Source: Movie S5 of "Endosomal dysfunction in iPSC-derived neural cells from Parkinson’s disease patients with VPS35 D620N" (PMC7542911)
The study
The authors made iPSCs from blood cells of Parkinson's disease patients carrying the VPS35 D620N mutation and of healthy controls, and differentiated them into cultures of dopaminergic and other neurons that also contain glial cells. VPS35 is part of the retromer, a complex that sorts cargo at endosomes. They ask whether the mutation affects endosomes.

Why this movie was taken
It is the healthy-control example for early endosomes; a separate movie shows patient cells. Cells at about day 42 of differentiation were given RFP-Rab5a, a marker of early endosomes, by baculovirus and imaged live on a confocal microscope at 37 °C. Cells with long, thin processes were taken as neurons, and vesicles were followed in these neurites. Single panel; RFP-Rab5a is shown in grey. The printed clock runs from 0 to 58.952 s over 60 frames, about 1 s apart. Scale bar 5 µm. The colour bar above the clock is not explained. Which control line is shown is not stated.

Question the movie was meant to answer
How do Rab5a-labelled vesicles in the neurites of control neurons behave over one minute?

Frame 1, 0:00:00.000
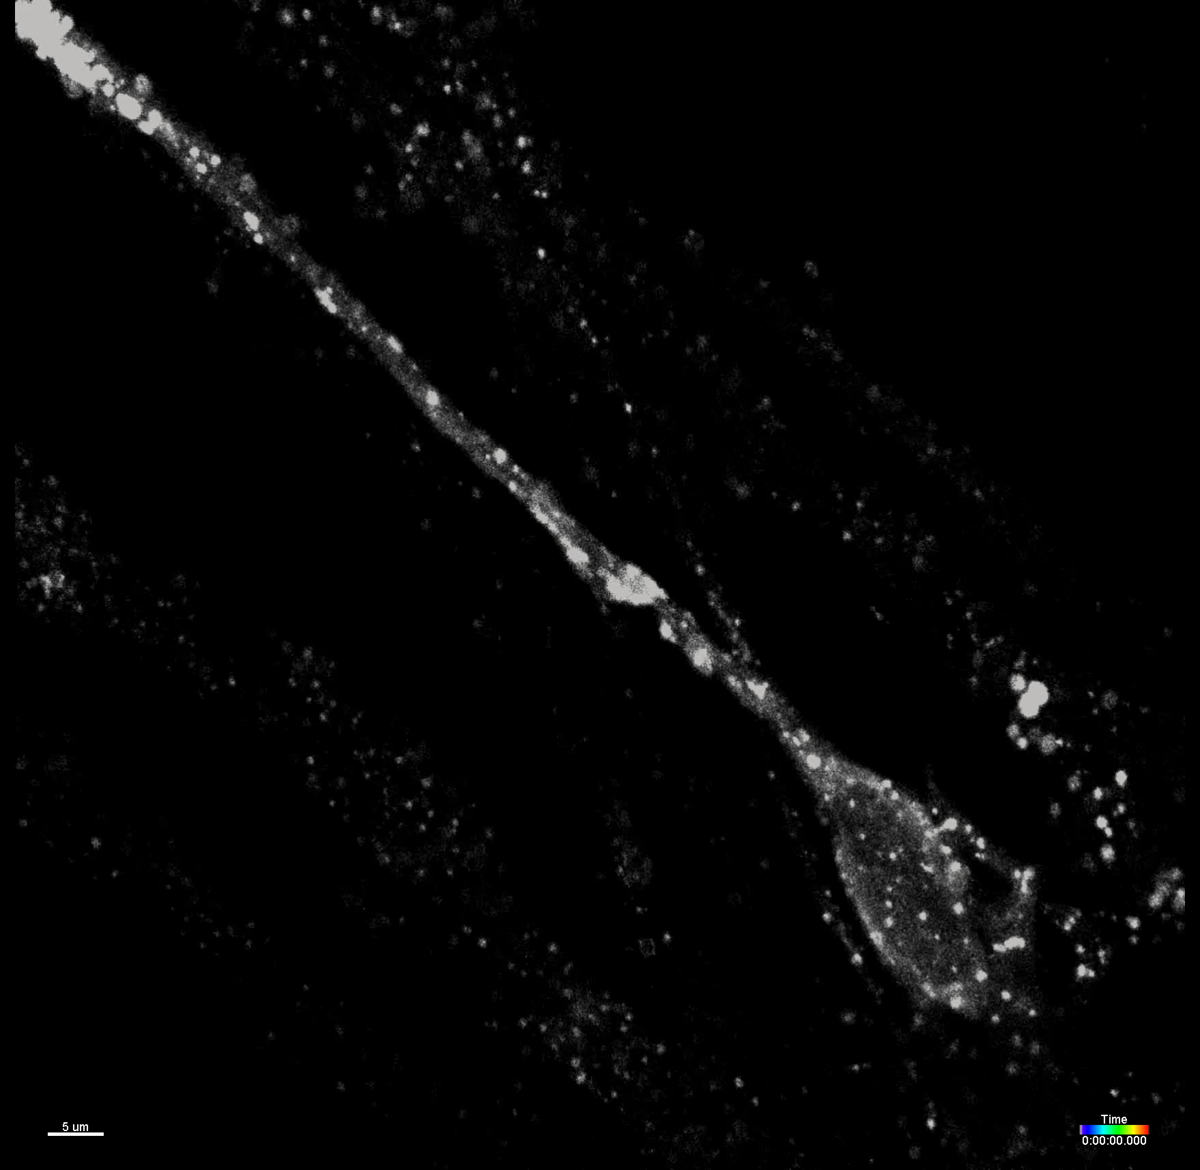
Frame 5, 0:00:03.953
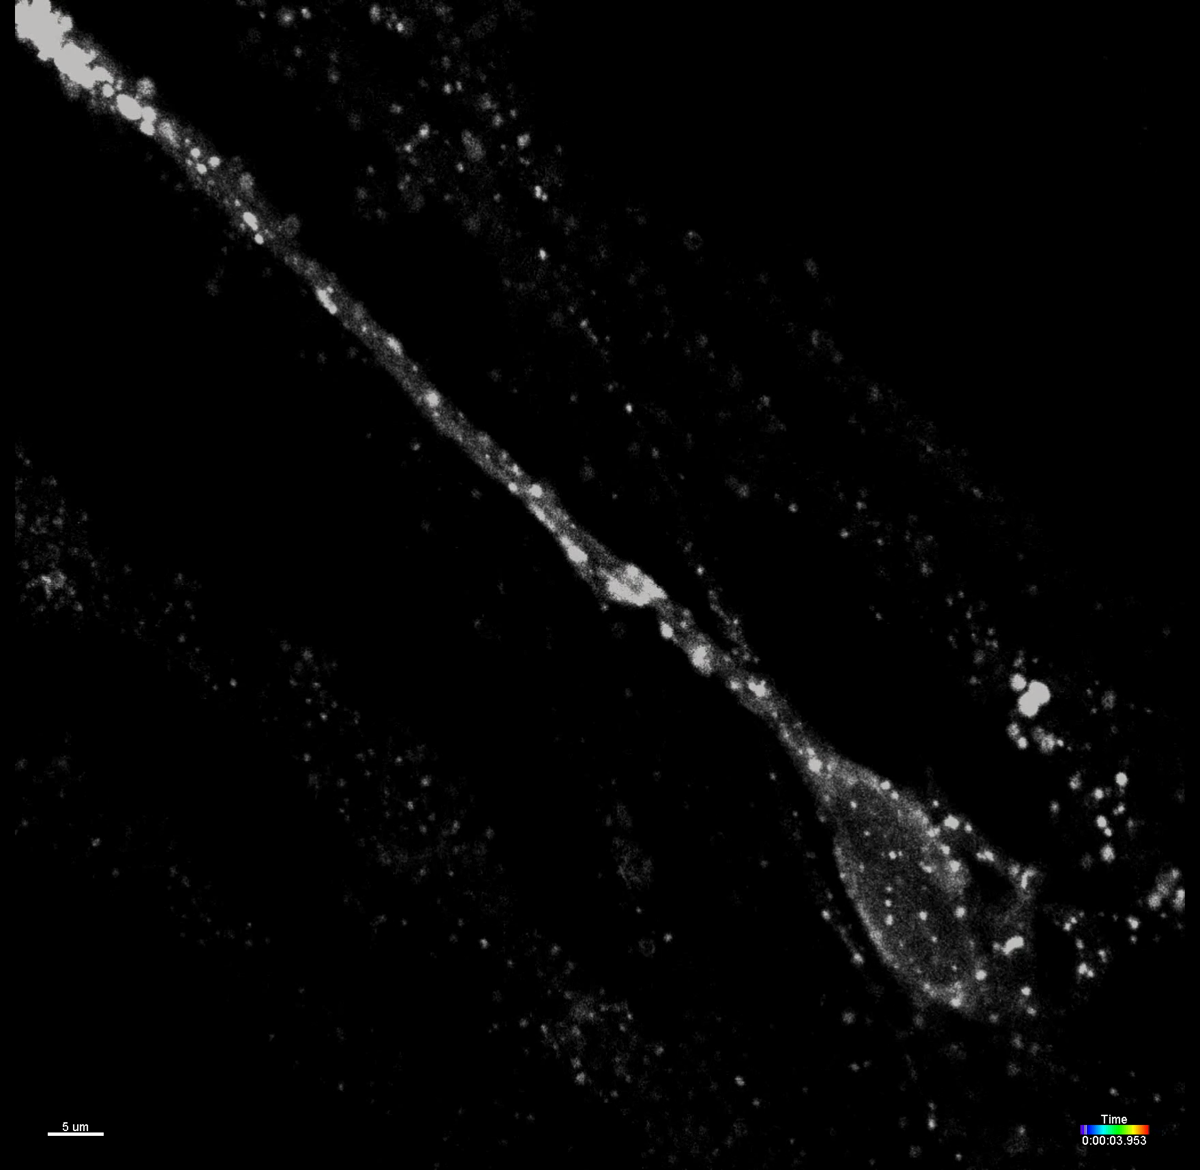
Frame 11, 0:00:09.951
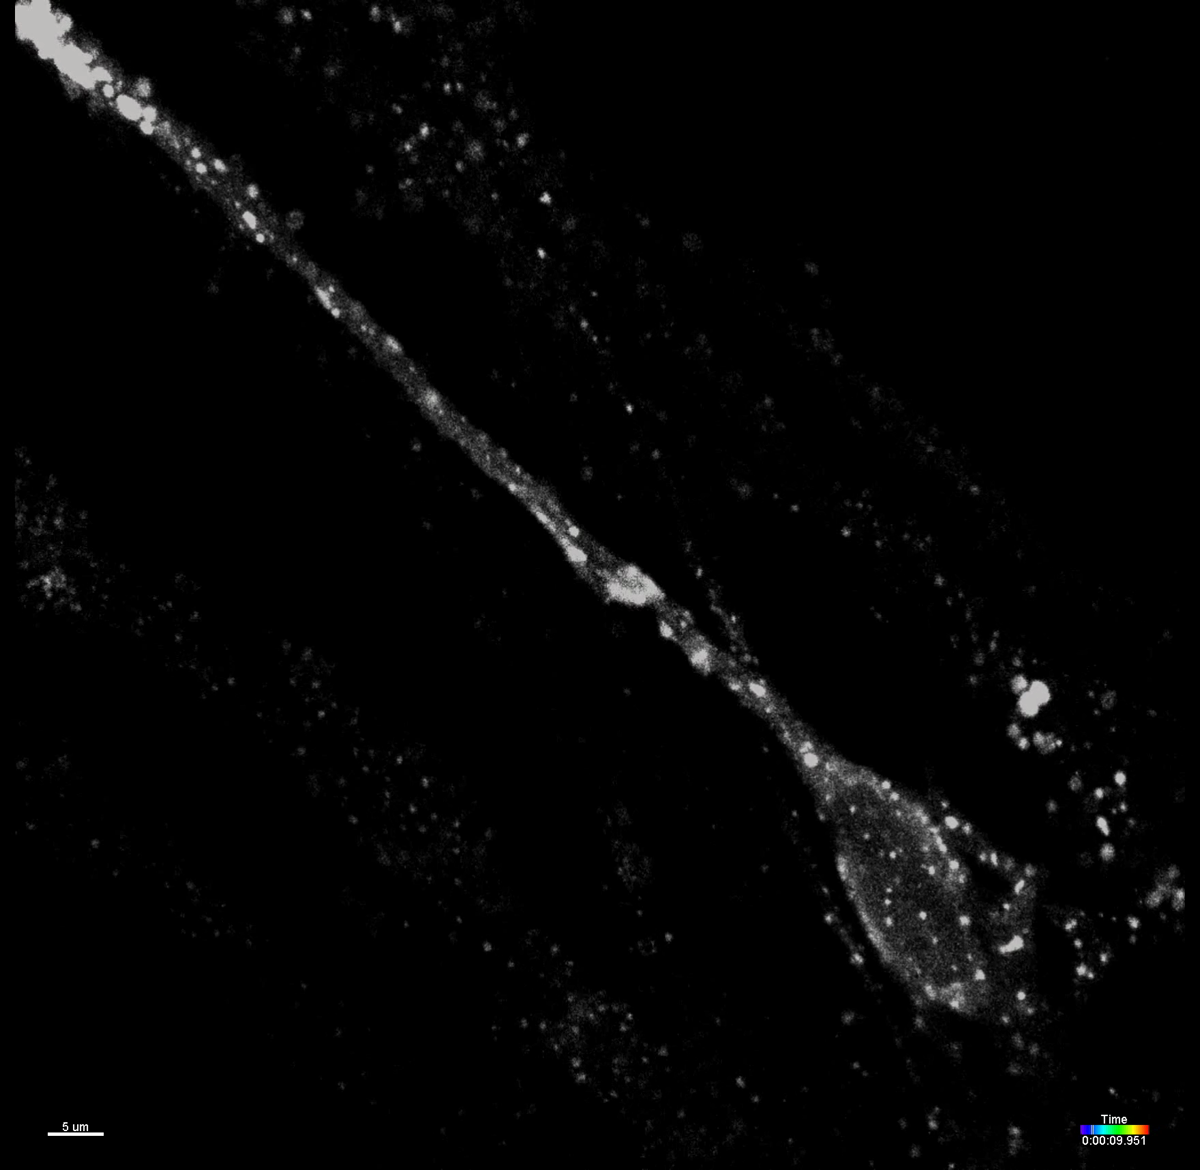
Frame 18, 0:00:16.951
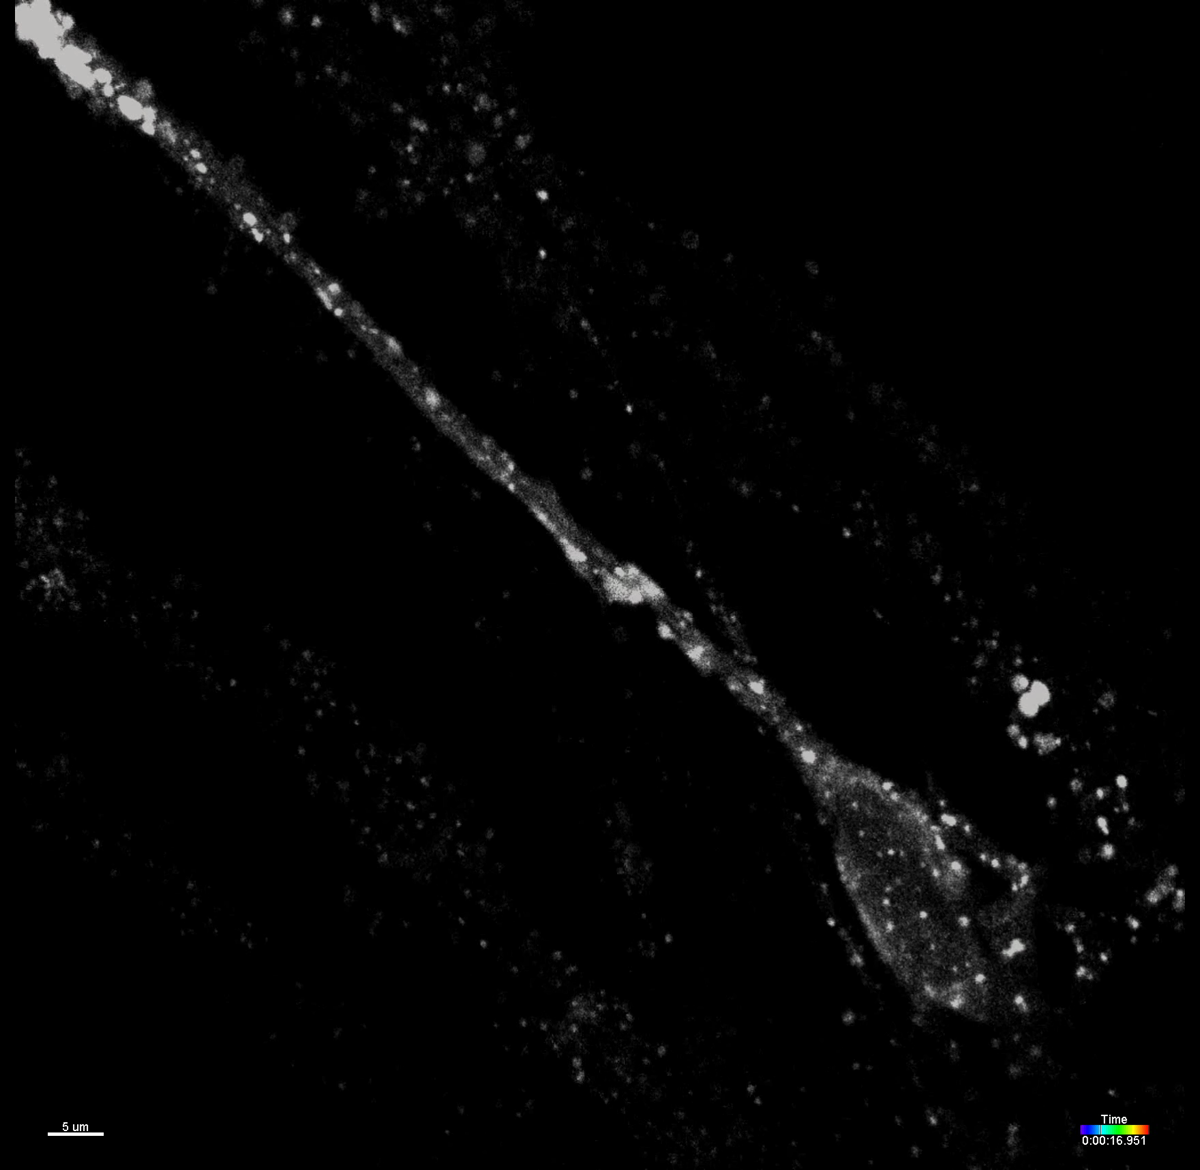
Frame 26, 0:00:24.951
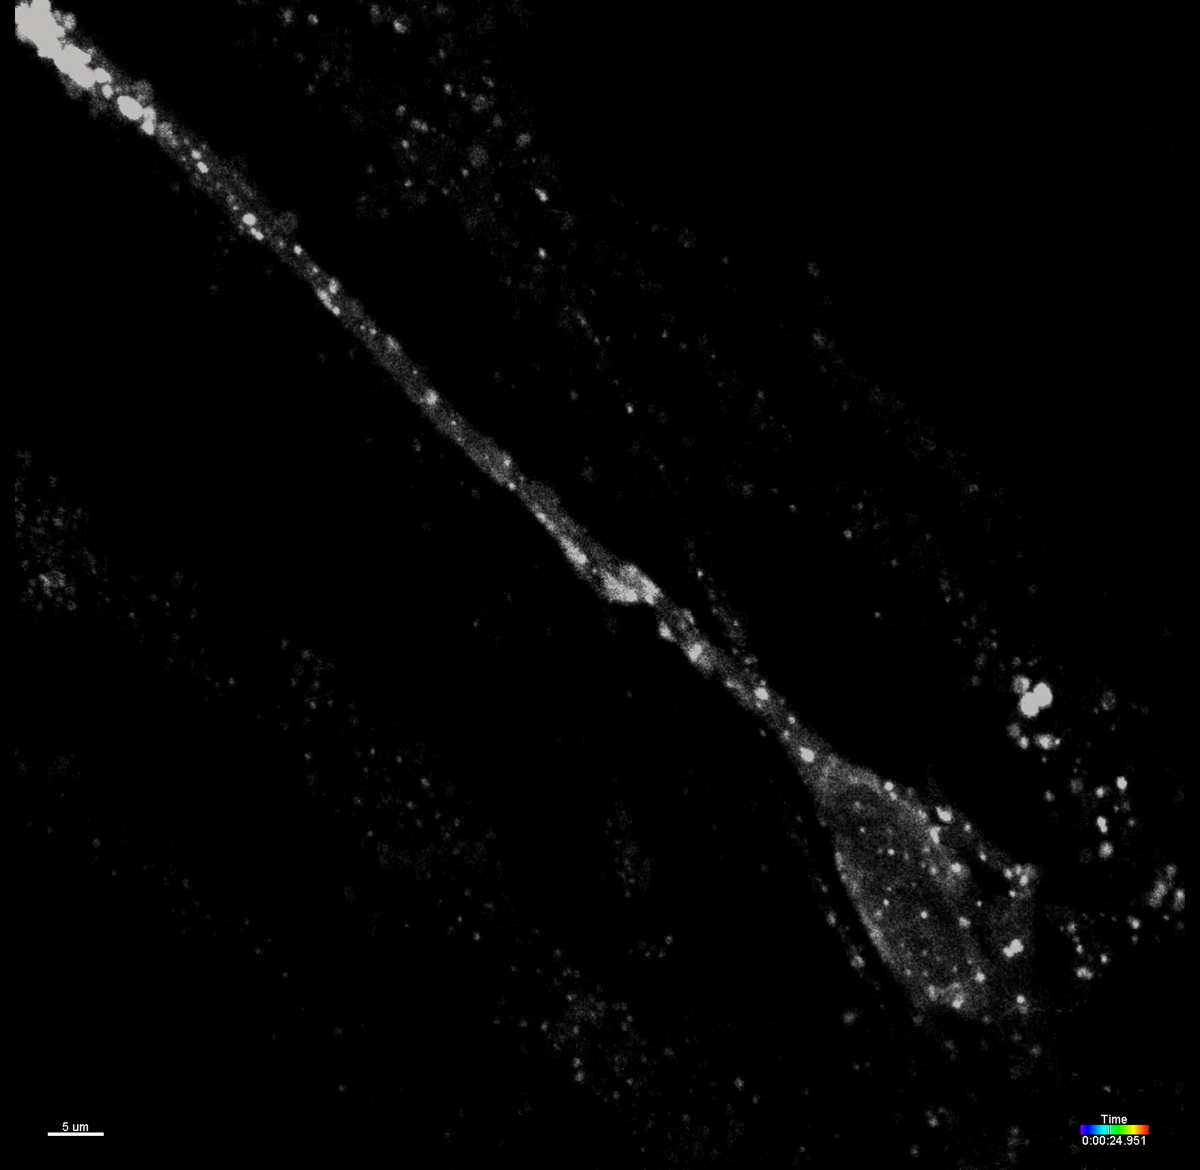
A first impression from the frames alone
Three early endosomes leave one small site within seconds and run along the same edge to nearly the same stop. The notes follow three Rab5a vesicles that depart one after another from one region, run inward at about 2 to 2.7 µm/s along the same side of the neurite and park within about 2 µm of each other, after a time with no departures there. Independent motor engagement would be expected to scatter departure times and stops. A shared track, a local release signal (for example a brief change in calcium or in Rab5 or dynein-adaptor state), or removal of one blocking neighbour could explain the burst. The order is seen; the common cause is inference, and three events could cluster by chance.

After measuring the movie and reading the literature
Three endosomes run inward, from two separate sources
In one nerve-cell process three endosomes started inward within about five seconds along the same side and stopped about two micrometres apart, but one was most likely a blurred neighbour coming into focus and the other two came off one parked spot, so no common "release signal" is needed.

Early endosomes in neurites alternate between parking and fast runs. The first reader saw three leave one spot almost together and suspected a shared trigger. What cannot be tested comes first: this is one event in one neurite, nothing reports calcium, motors or microtubules, and no second control Rab5a movie exists.

The three runs are real. All go towards the soma on the upper-right edge. The first runs at 2.1-2.4 µm/s, the second irregularly at about 2.5, the third at up to 3.0. Drift is under one pixel, and the other two members of the parked trio stay put.

Only two of the three started at the same spot. The first matches a blurred vesicle about 2 µm nearer the soma: its brightness drops from 63 to 21 in the frame in which the runner appears in focus. The second comes off the third trio member, which shows two close peaks in frames 10-11 and is then 16% dimmer while its neighbours are not. The third runner is the remainder of that same spot, leaving about four seconds later. One measurement goes against a simple division: the small piece carries over twice the light the parent lost. Clipped display may explain that, but two touching vesicles parting remains possible.

They do not reach one stop. They halt about 2.1 µm apart, spanning 4.3 µm, first to leave farthest on. The neurite's diffuse signal narrows there at all four thresholds tried, and a fourth runner slows there on a more central path. But the first runner passed the narrowest part, and parked residents are dense enough for coincidence. Crowding or calibre is a guess.

Chance is not excluded: four departures spread at random over the minute put three within five seconds 7% of the time, before allowing for selection or for the shared parent. Kymographs of three other movies showed no such file by eye, 0 of 3. An automated search failed its shuffle control.

The paper already prints part of this. Supplementary Fig. S5a, by eye, shows frames 9-13 of this site as its control fission example. Figs 3, 4, 5, S4, S7 and S2 and the text do not treat grouped starts or stops. Fast retrograde Rab5 runs and stalls at crowded or narrow places or microtubule ends are known.

What remains is one example of a piece, then the rest of its parent, moving off along one side within seconds.

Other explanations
1. Local release signal (calcium, Rab5 or dynein adaptor). For: three starts in about 4-5 s. Against: 2 of 3 trio members did not leave then. With four departures in 59 s, chance puts three within 5 s in 7% of cases and within 3.5 s in 4%, before allowing for selection after viewing and for R2 and R3 sharing a spot. Untestable here; about 8%.
2. Removal of one blocking neighbour. For: R1 lay on the soma side and left first. Against: it was blurred and about 2 µm away; R3 waited about 4 s more. About 8%.
3. One shared microtubule, or its end, setting path or stops. For: same edge. Against: three stops 2.1 µm apart; R4 slows there on another line. Not resolvable; about 25% as a contributor.
4. R2 was a separate small vesicle touching the third trio spot, not a fragment. For: flux not conserved. Against: no second peak in frames 6-9 and the spot dims as R2 leaves. About 40%.
5. Runners only passing through from elsewhere. Rejected for R3, seen parked throughout frames 5-14; R1 does come from outside the trio.
6. Drift or display artefact. Rejected: drift below 1 px and other trio members static.

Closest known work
Nearest: PMC7542911 (source, opened) prints R2's departure as a fission. Left over: R1, R3 leaving about 4 s later, and the spaced stops.
PMC6385319 (Goto-Silva 2019, opened): Rab5 endosomes in mouse hippocampal axons, fast retrograde component 1.88 µm/s and retrograde bias. Same cargo and speed class; passages read do not treat grouped departures.
PMC6823667 (crowding review, opened): stationary cargo, actin-rich regions and narrow calibre stall cargo and cause local build-up. Same kind of stopping; a review, not this cell type.
PMC7873188 (Gramlich 2021, opened): C. elegans vesicles pause repeatedly at places taken to be microtubule ends; pauses beside stalled vesicles are set aside as ambiguous. Different cargo and animal.
PMC6245579 (calibre review): abstract only. PMC13083050 (Sood 2018, traffic jams): could not be opened.

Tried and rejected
Automated search for fast runs failed its control: frame-shuffled stacks gave as many or more hits (hit lists were capped at 61), so it is not used; runs elsewhere were judged only by eye. Flux balance between the trio spot and R2 came out against simple fission. Scan statistics assume independent departures, which R2 and R3 are not. Match of stops to resident spots is weak because residents are dense. My first figure of a 22% flux loss used a fixed aperture; the tracked aperture gives 16%, which replaces it. The Fig. S5a match is by eye, not pixel registration.

